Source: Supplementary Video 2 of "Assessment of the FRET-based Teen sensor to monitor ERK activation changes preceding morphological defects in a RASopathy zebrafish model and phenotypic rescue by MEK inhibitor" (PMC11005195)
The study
The authors test whether the Teen reporter line, Tg[ef1a:ERK biosensor-nes], can be used to follow ERK activity in whole zebrafish embryos when RAS-MAPK signalling is altered by drugs, growth factor or a Noonan syndrome-causing Shp2 variant.

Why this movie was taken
It tests a growth factor added to the bath, using a faster scan than the spectral method used elsewhere in the paper. A live Teen embryo (the methods give 10 somites, about 15 hours post-fertilisation) is mounted in agarose and exposed to recombinant EGF, 1 mg/ml. The sensor has a CFP donor and a YPet acceptor; active ERK changes its shape and increases FRET. CFP is excited at 458 nm and both emissions are recorded by confocal xyzt scanning, 5 µm z-steps, 1 min interval. Left panel: "baseline"; right panel: "post EGF treatment". Scale bar 200 µm. No clock is printed, and it is not stated whether the 13 frames step through time or depth, or whether the colour scale shows FRET or the FRET/CFP ratio. Red arrows in some frames are author annotations.

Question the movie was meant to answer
Does the sensor signal differ between baseline and after EGF is added, and if so, where in the embryo?

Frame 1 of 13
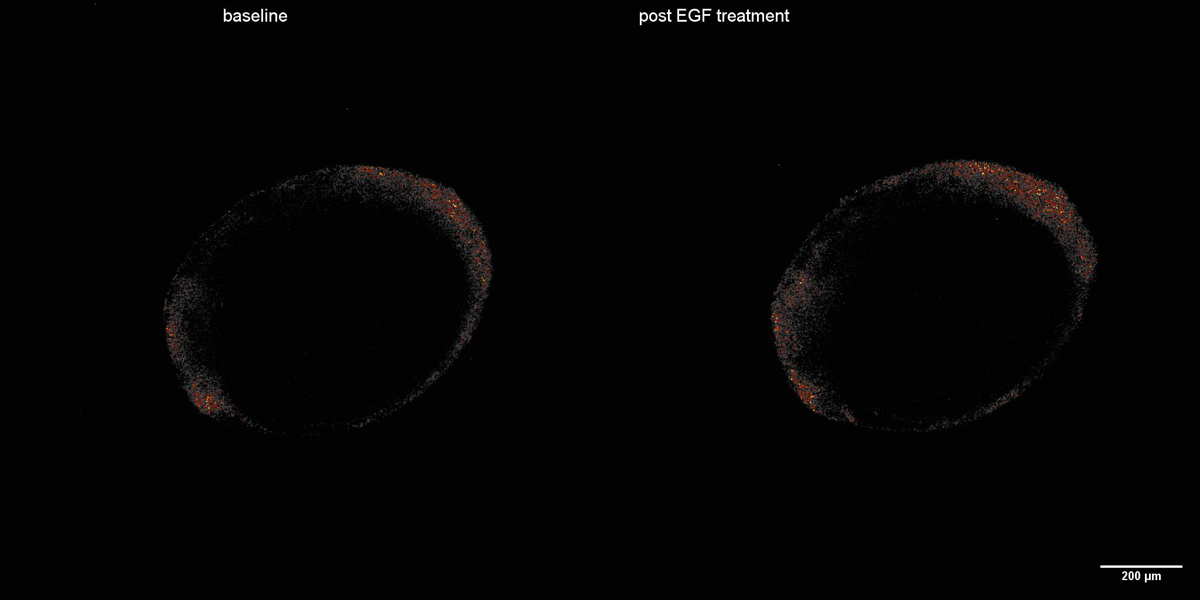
The 10-somite zebrafish embryo is wrapped around its yolk, with head and tail thickening toward opposite ends of the curved body axis. Its cells carry the Teen sensor, kept in the cytoplasm by a nuclear export signal. When ERK phosphorylates the sensor, it folds so that CFP passes more energy to YPet. In other work, FGF drives much of the ERK activity at this stage, notably in the tailbud and parts of the brain. Added EGF should bind EGF receptors and act through Grb2/SOS, Ras, Raf and MEK, provided it penetrates the outer epithelium and the cells express the receptor.

The baseline embryo already gives signal in two thick stretches of embryonic tissue, strongest in a long arc and in a compact patch near the opposite end, while the yolk stays dark and the thin covering over it is faint. I can't tell head from tail securely in this section. After EGF, the same regions carry the signal, but it looks denser in the arc and extends further into the opposite tissue. That fits raised ERK activity, but the two sections don't match exactly, and thicker tissue or more sensor in the plane could look the same if this is FRET intensity rather than a ratio.

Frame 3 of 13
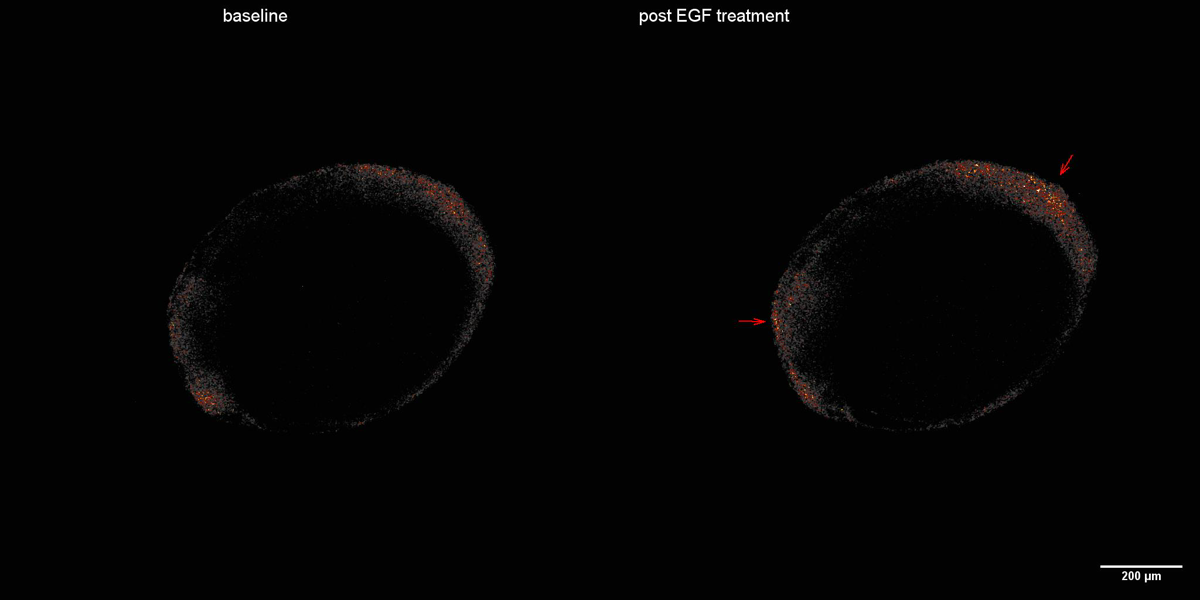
The tissues with high sensor signal stay the same over these frames, so I see no spreading wave of ERK activation. After EGF, the strongest points in the thick arc gather near its bend, and mostly lie some 30-60 µm below the surface rather than in the outermost cells; away from the bend the strong band lies closer to the surface. At the opposite end, the signal is strongest along the surface rim and in the compact corner patch. The authors mark the arc in both frames, with the corner patch first and then the rim. EGF from the bath should reach surface cells first, but the bend shows no surface-first pattern, and the baseline arc is layered in a similar way, so this is probably normal patterning or sensor distribution.

The treated arc remains denser in strong points than the baseline arc, while the corner patch is present in both and is, if anything, stronger at baseline. The difference therefore looks regional in a frame-by-frame comparison, but the baseline embryo slides by about 6 µm over these frames while the treated one stays still, so the two panels do not yet show the same section. Individual bright points change between frames like noise.

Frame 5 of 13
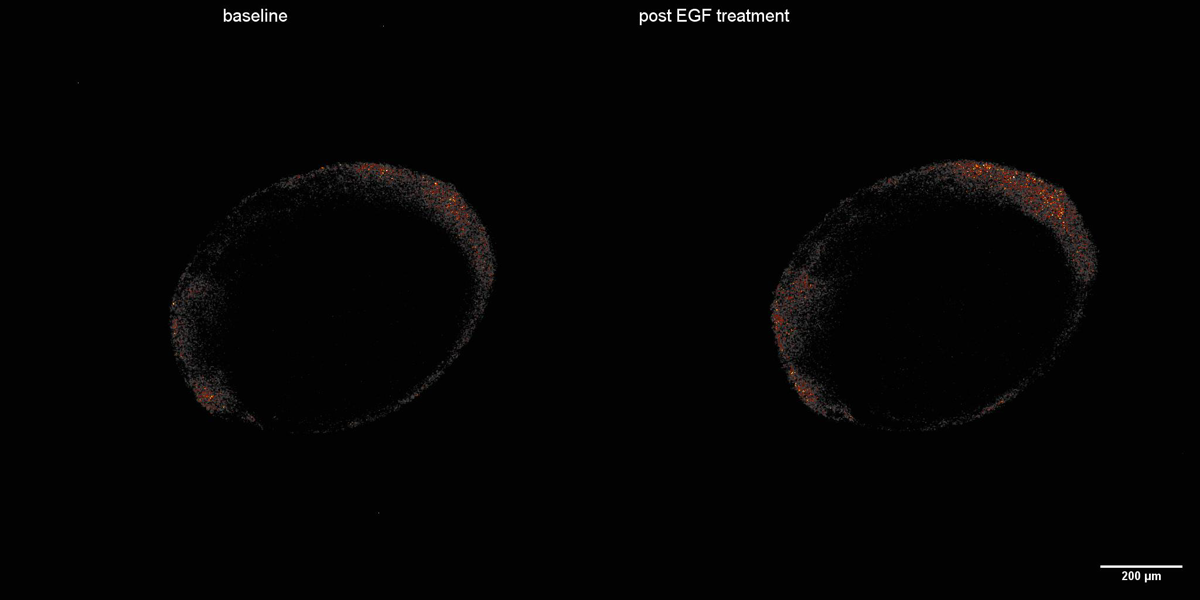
The EGF-treated embryo holds its pattern: strong sensor signal near the bend of the arc still peaks some 30-60 µm below the surface and thins toward the yolk, much as two frames ago. The deeper cells share the high signal from the start, so I see no surface-to-deep progression. EGF may already have reached them, or they may have had active ERK already, probably driven by FGF. At the opposite end, the rim stays strong and deeper tissue is slightly stronger, within the flicker between frames.

The baseline embryo changes more, with no EGF present. Tissue inside its opposite end has brightened by more than half since the first frame, while the compact corner patch and the stretch of arc beyond the bend have dimmed, so its arc signal now gathers near the bend. It has also slid by about 10 µm since the first frame, whereas the treated embryo has hardly moved. The baseline is therefore probably settling in its agarose and bringing a different section into view, though development isn't excluded. The treated arc still exceeds baseline, but part of the difference at the opposite end belongs to this shift rather than to EGF.

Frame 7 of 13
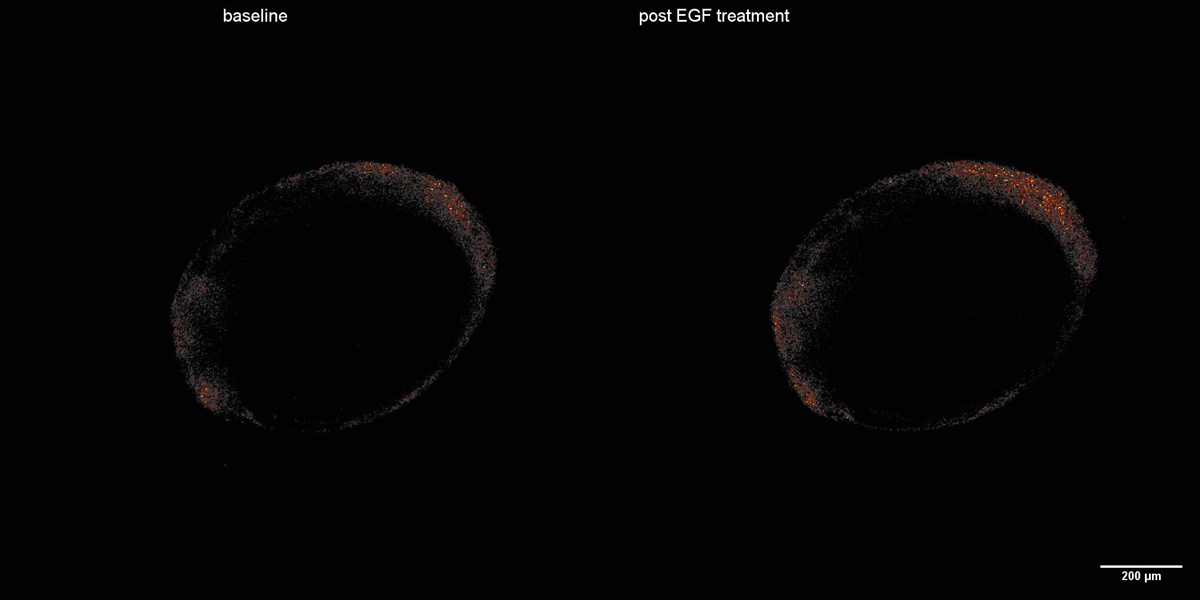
After EGF, the thick arc holds a nearly continuous stretch of high sensor signal, where the baseline embryo has two patches separated by weaker tissue. Both embryos are strongest near the bend, so EGF may be raising ERK activity around domains that were already active, rather than creating a new pattern. A general gain in signal, from more sensor in the section or brighter imaging, could fill the gap in the same way.

The thin layer over the yolk remains mostly faint after EGF, although it faces the bath directly. Exposure alone therefore doesn't predict high signal. These cells may respond weakly, or be too thin to hold much sensor. At baseline, the covering next to the arc has also faded since the first frame, so its signal depends strongly on the section.

The treated embryo has stayed in place to within about a micrometre since the first frame, with nearly the same outline, which fits repeated views over time better than steps through depth. Its total signal has crept up by about 6%, but the untreated baseline has crept up by about 5%, so this small rise needs no EGF. If these are minutes, any large response was complete before the treated series began.

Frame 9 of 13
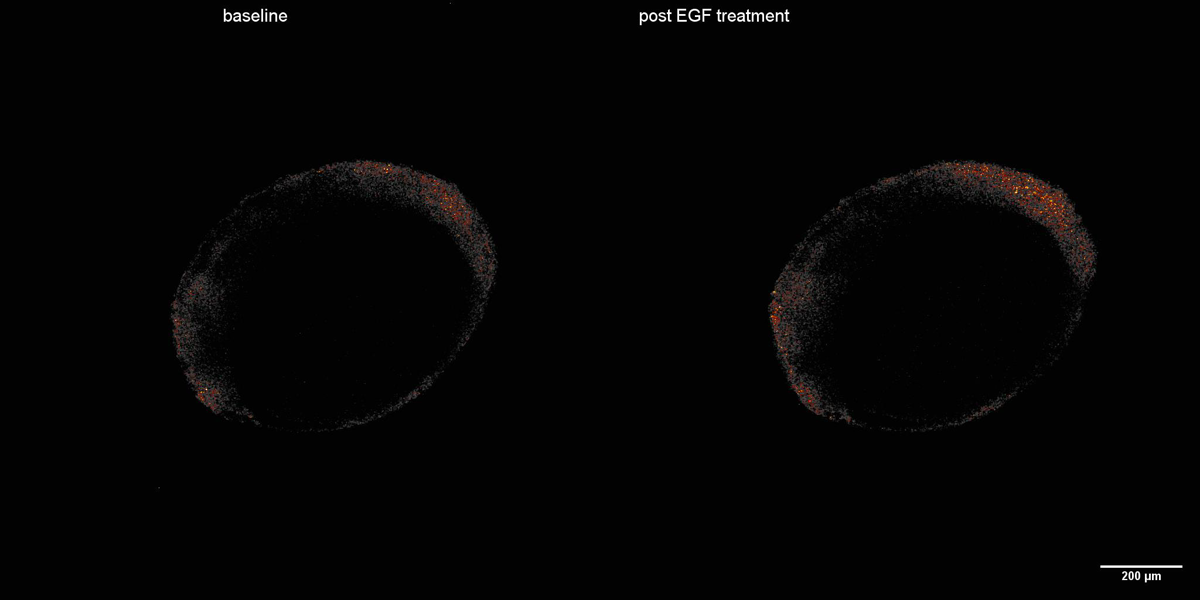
The EGF-treated embryo holds its pattern over this interval: sensor signal in the thick arc stays high and densest near the bend, with no steady rise or decline. In cultured PC-12 cells, EGF drives an ERK peak after about 6 minutes that then subsides in many cells through feedback (PMC4670727). I see no such rise and fall here. The arc may be in a sustained state, or the difference from baseline may not be an ERK response at all.

At the opposite end, the treated rim is strong and the tissue beneath it is weaker than the rim, but both exceed baseline, the deeper tissue by the larger proportion. Higher signal there is therefore not confined to the surface. The corner patch is about equal in the two panels, so it probably marks a domain active without added EGF. The two patches in the baseline arc are still separated by weaker tissue, which the treated arc bridges.

The baseline embryo has almost stopped sliding, and its outline has come to lie where the treated series started. This suggests one embryo that settled before EGF and was then imaged again, so the frames are more likely time than depth.

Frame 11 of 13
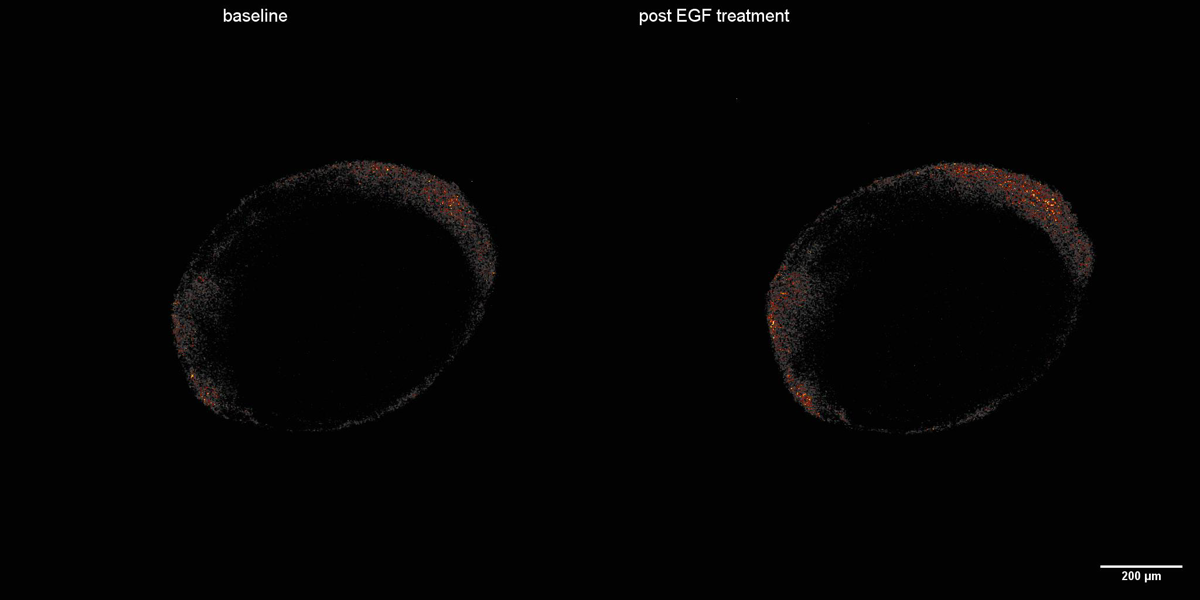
The EGF-treated embryo keeps the same regional pattern, with no sign that ERK activity is spreading or being shut down. Sensor signal stays dense in the thick arc and is strongest near the bend, about 15-20% above the matching baseline tissue. If this is a response to EGF, the treated cells are probably balancing ERK phosphorylation against phosphatase activity at a higher level. Without seeing the moment EGF arrived, I can't separate that from brighter imaging.

At the opposite end, the treated tissue keeps its strong rim and compact corner patch, and moderate signal reaches inward from the rim. All three exceed baseline here, the deeper tissue most in proportion. Baseline shows the same corner patch, which again points to a domain active without added EGF.

The treated embryo now shifts as a whole, by about 8 µm in two frames, while baseline has come to rest. The baseline settled in ever smaller steps onto the position where the treated series began, which is how a mounted embryo drifts over time and not what depth steps would give. The treated embryo's shift means that small changes from here on may again reflect a different section.

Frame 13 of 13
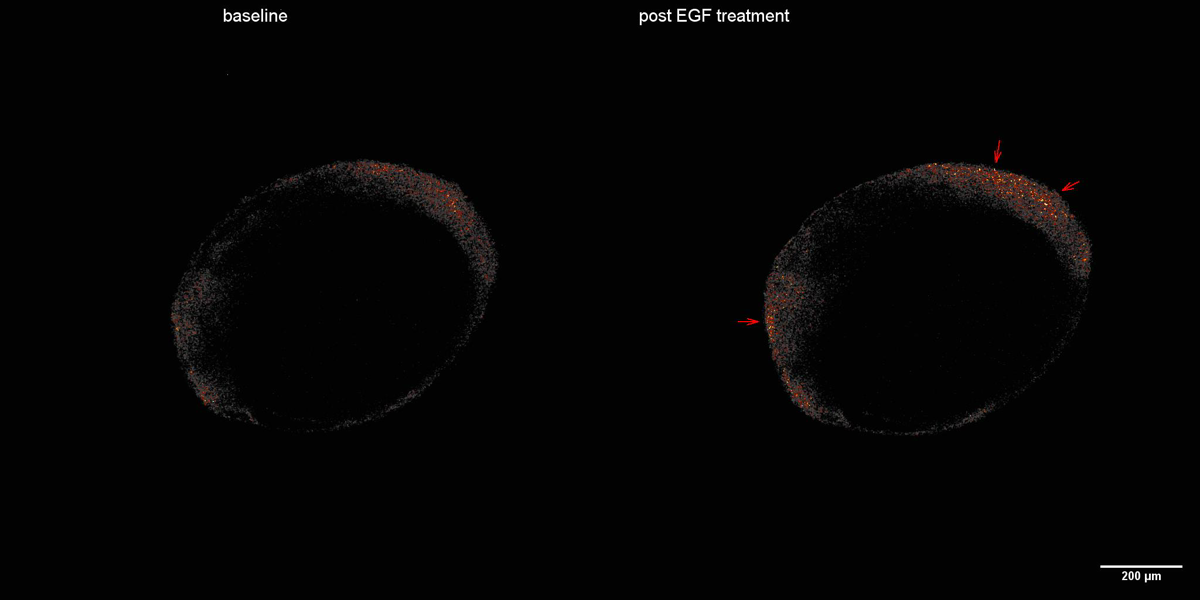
The sensor keeps its regional pattern to the end, with no late wave or shutdown of ERK activity. After EGF, strong signal is spread more evenly along the thick arc, from the bend back through the second marked site, and the rim at the opposite end stays high. Baseline is strongest in the same places but weaker.

The last baseline frame lies within about a micrometre of the first treated frame and shows nearly the same section, so this is almost certainly one embryo before and after EGF. Between those two frames the summed signal steps up by about a fifth, far more than between most neighbouring frames. The step is not selective: bright arc tissue gains about 16%, faint tissue about 25-35%, and the lower part of the thin yolk covering about 20%, and even the sparse signal in the yolk rises. EGF may have raised ERK activity across the embryo, but brighter imaging of the second series would look the same. The covering next to the arc is faint, but it had already faded by about two thirds before EGF, so it does not argue against a uniform gain.

The treated embryo has moved by about 17 µm over the last six frames, which probably explains the changed outline of the tissue joining the two ends. An untreated second series would be needed to separate EGF from imaging gain.

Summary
The Teen sensor reports ERK activity in the cytoplasm: phosphorylation by ERK folds it, raising energy transfer from CFP to YPet. EGF in the bath should activate ERK through its receptor, Ras, Raf and MEK. In this 10-somite embryo (about 15 hours), signal already marks two thick tissue regions at baseline: a long arc, strongest near its bend, and the opposite end, with a surface rim and a compact corner patch. The yolk is dark and its thin covering faint.

The baseline embryo slides by about 15 µm in ever smaller steps, and its last frame matches the first treated frame in position and pattern. The panels therefore almost certainly show one embryo, and the frames time rather than depth, about 12 minutes each at one minute apart. Summed signal steps up by about a fifth between the two series. Afterward the treated pattern persists with no spreading wave or shutdown, and creeps up by roughly 10%, little more than the 7% rise at baseline without EGF. The treated embryo slides by about 17 µm over its last six frames. The onset of any response was not seen.

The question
Partly. The sensor signal differs between panels: comparing the last baseline with the first treated frames, where the section is nearly the same, the bright arc gains about 16% and fainter tissue about 25-35%. The arc shows it best, because its two separate strong patches become one continuous stretch. The rim and deeper tissue at the opposite end also gain, but the deeper tissue had already more than doubled during baseline, so comparing early frames side by side overstates the EGF effect. The corner patch changes least.

The increase is spread across the embryo. It includes the lower yolk covering, and the sparse signal in the yolk rises too. The colour scale exaggerates it: a rise of a fifth more than doubles the area shown as strong. The movie cannot show that EGF caused the difference, since brighter imaging in the second series would look the same. It lacks a vehicle control, the moment of addition and a stated ratio scale.

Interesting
First, baseline signal is patterned, with peaks near the arc's bend and in the corner patch. In other Teen embryos, high FRET/CFP ratios mark brain regions, new somites and the tailbud, and the tailbud signal falls when FGF receptors are blocked (PMC6337290). These may be such domains, or just tissue with more sensor. I am confident of the pattern, not its cause. An FGF receptor inhibitor, phospho-ERK staining and a sensor that cannot be phosphorylated would separate these.

Second, the step after EGF is similar across strong and weak tissue. EGF may act on most cells, or the second series may simply have been imaged brighter. My confidence that it is embryo-wide is moderate, and my confidence in its cause is low. The FRET/CFP ratio, a vehicle-treated embryo and an EGF receptor inhibitor would test this.

Third, near the bend of the treated arc, signal peaks some 30-60 µm below the surface from the first frame, with no visible surface-to-deep progression. EGF may already have penetrated, surface cells may have relayed a signal, or deep cells may have had active ERK beforehand, as the layered baseline arc suggests. My confidence is low to moderate. Labelled EGF and continuous imaging through its addition would distinguish these.

